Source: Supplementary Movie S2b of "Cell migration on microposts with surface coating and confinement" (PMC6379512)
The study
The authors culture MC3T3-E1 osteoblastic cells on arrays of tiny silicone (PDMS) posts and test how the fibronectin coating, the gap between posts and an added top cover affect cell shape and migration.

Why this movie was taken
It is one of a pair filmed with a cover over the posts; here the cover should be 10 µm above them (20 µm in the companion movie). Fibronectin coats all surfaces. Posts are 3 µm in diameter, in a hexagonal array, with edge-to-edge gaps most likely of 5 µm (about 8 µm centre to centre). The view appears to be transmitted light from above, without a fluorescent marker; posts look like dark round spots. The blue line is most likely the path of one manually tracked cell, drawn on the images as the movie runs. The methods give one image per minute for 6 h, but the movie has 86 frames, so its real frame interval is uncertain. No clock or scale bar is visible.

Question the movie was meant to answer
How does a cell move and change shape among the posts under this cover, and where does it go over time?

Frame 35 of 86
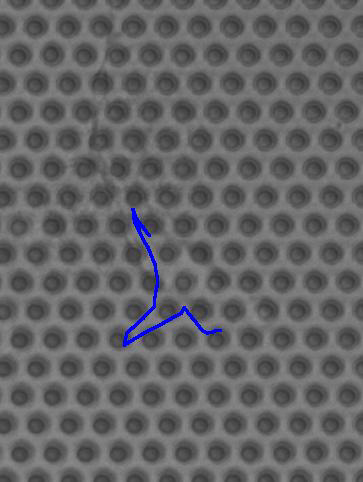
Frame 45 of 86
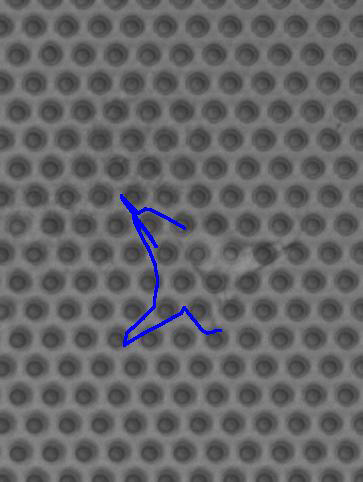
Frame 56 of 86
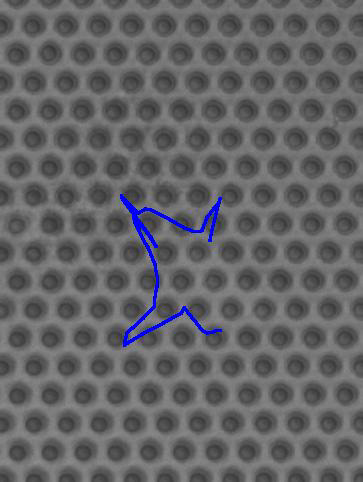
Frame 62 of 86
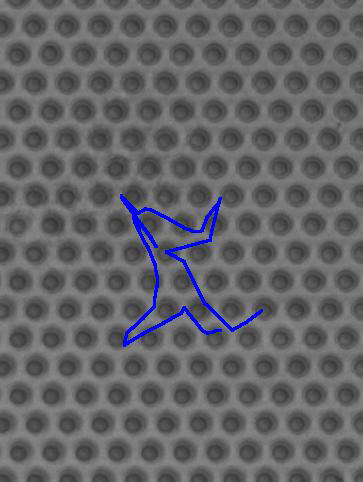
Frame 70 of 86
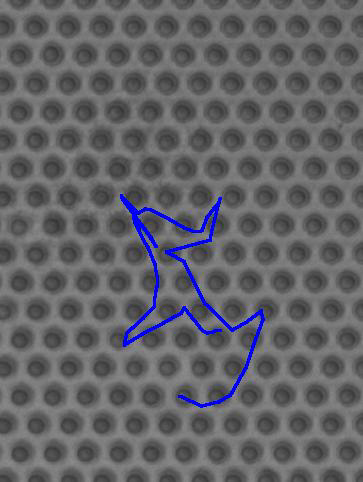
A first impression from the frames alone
The cell leaves the focused post level just after dropping its last visible post-held process, then makes broad smooth fronts. Seen: the right-hand process is long at frames 45-46 and gone at 47. By 47-49 the sharp, bright-edged body becomes a faint smooth patch while the posts keep their contrast. It stays faint for the rest of the movie, and its processes are broader and are not visibly deflected by single posts. Inference: the cell moved its grip from posts to the cover or floor, and losing post adhesion may have triggered the switch. This would be a change of migration mode within one cell in fixed geometry. Flattening without a change in height is the main alternative, and blur itself makes processes look smoother.

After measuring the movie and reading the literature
Covered cell leaves the post layer in steps
Under a low cover, one bone-forming cell goes from sharply imaged among the posts to a faint smooth patch, starting well before it lets go of its last visible post, so losing that post is unlikely to have started the change.

No z-stack, adhesion label or second cell is available, so height, attachment to the cover and cause cannot be tested here. What follows concerns one tracked cell in one movie.

The first reader proposed that this osteoblastic cell left the focused post level just after losing its last post-held process at frames 46-49, and that the loss may have triggered a change of migration mode.

The loss of focus is real. Once the static posts are subtracted, the cell shows crisp strands around posts in frames 1-32. Sharp detail falls to almost nothing between 46 and 51 and does not return in any sustained way. The posts keep their contrast, and a second cell that enters later is crisp while the tracked cell remains faint. A focus step is excluded.

The proposed order is wrong. The body had already become a bright smooth patch from frame 33, while its processes stayed sharp, as expected of a cell tilted across two heights. That change of state is lasting, but its abruptness is less certain: the 32-33 jump is the largest in the movie at only one of three settings. At 47 the shaft of the right process vanishes, yet a structure stays on one post through 50, when a thin line joins it to the faint body.

The proposed trigger therefore fails its timing test. It is weakened further because at least four earlier process losses, counted by eye, were not followed by lasting brightening. One loss, at 32-33, does coincide with the first brightening, but lifting could equally have pulled the process free.

Other measurements count against a pure height change. Broad contrast falls as well as fine detail, so the cell probably also thinned. The direction of defocus was not calibrated; upward movement is inferred from the geometry and the authors' description. Post bending was distorted by the cell's own brightness. Broad fronts may be partly blur.

In 0 of 3 other movies opened does the tracked cell fade this way, but optics differ and only one movie has the low cover.

The source paper already says that this cell changed position rapidly in the vertical plane and could contact post tops and cover, and Fig 10 draws it spanning the gap. A companion paper reports traction on both opposing surfaces. What remains new is the order of events in one cell: body first, last post contact afterwards.

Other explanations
1) Thinning without height change (about 15% alone; probably contributes). FOR: fall in broad contrast; Gaussian blurring of frame 46 needed about sigma 6 px to bring it to 3.9. AGAINST: bright smooth body while processes stay sharp; a thin cell at post level should keep sharp edges. Gaussian blur is only a rough stand-in for defocus.
2) Movement down to the floor between posts (about 12%). FOR: fibronectin is there; the sign of defocus was not calibrated. AGAINST: broad outlines crossing post rows; paper says cells under this cover are not trapped between posts.
3) Focus drift, display scaling or splice (under 3%): steady posts and mean intensity, sharp second cell.
4) Some process release causes lift (about 10%, a cause and not exclusive of the above). FOR: the lower-right process vanishes in the same frame as first brightening, leaving ring-like remnants. AGAINST: at least 4 earlier losses without lasting brightening; lifting could equally pull processes free.

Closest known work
PMC6379512 (source, opened): nearest; same movie, states the vertical movement and contact with both surfaces. Left as new: only the order of events in this one cell (body fading before its last post contact is lost). PMC9061871 (opened at selected passages): same group and cell type, traction on opposing post arrays; cells pull on both layers at 10 µm but adhere more strongly to the bottom, barely to the top at 15 µm. Its focus on opposing posts differs; its full text and movies were not examined. PMC4424668 (not opened, abstract only): model of motility switching with confinement and adhesion, not height change.

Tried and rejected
Post bending as an adhesion test: 142 posts, remote-post noise limit about 0.19 px; shifts near the cell, up to 4 px, are contaminated by its brightness and some point away from it. Speed change: approximate track-tip path 2.9 µm/frame before 47 and 4.2 after, but it already rose from 2.6 (1-33) to 3.5 (33-47) and fell to 3.8 after 62; rough tip finding, manual track, one cell. Frame interval: total path about 297 µm over 6 h would be 0.82 µm/min, near the paper's 0.84, suggesting about 4.2 min per frame (inference). Threshold check of the 32-33 step: largest jump at 1 of 3 settings. Cross-movie contrast is not directly comparable because scale, optics and focus drift differ. Late front breadth not quantified because of blur. Literature searches found no closer case.

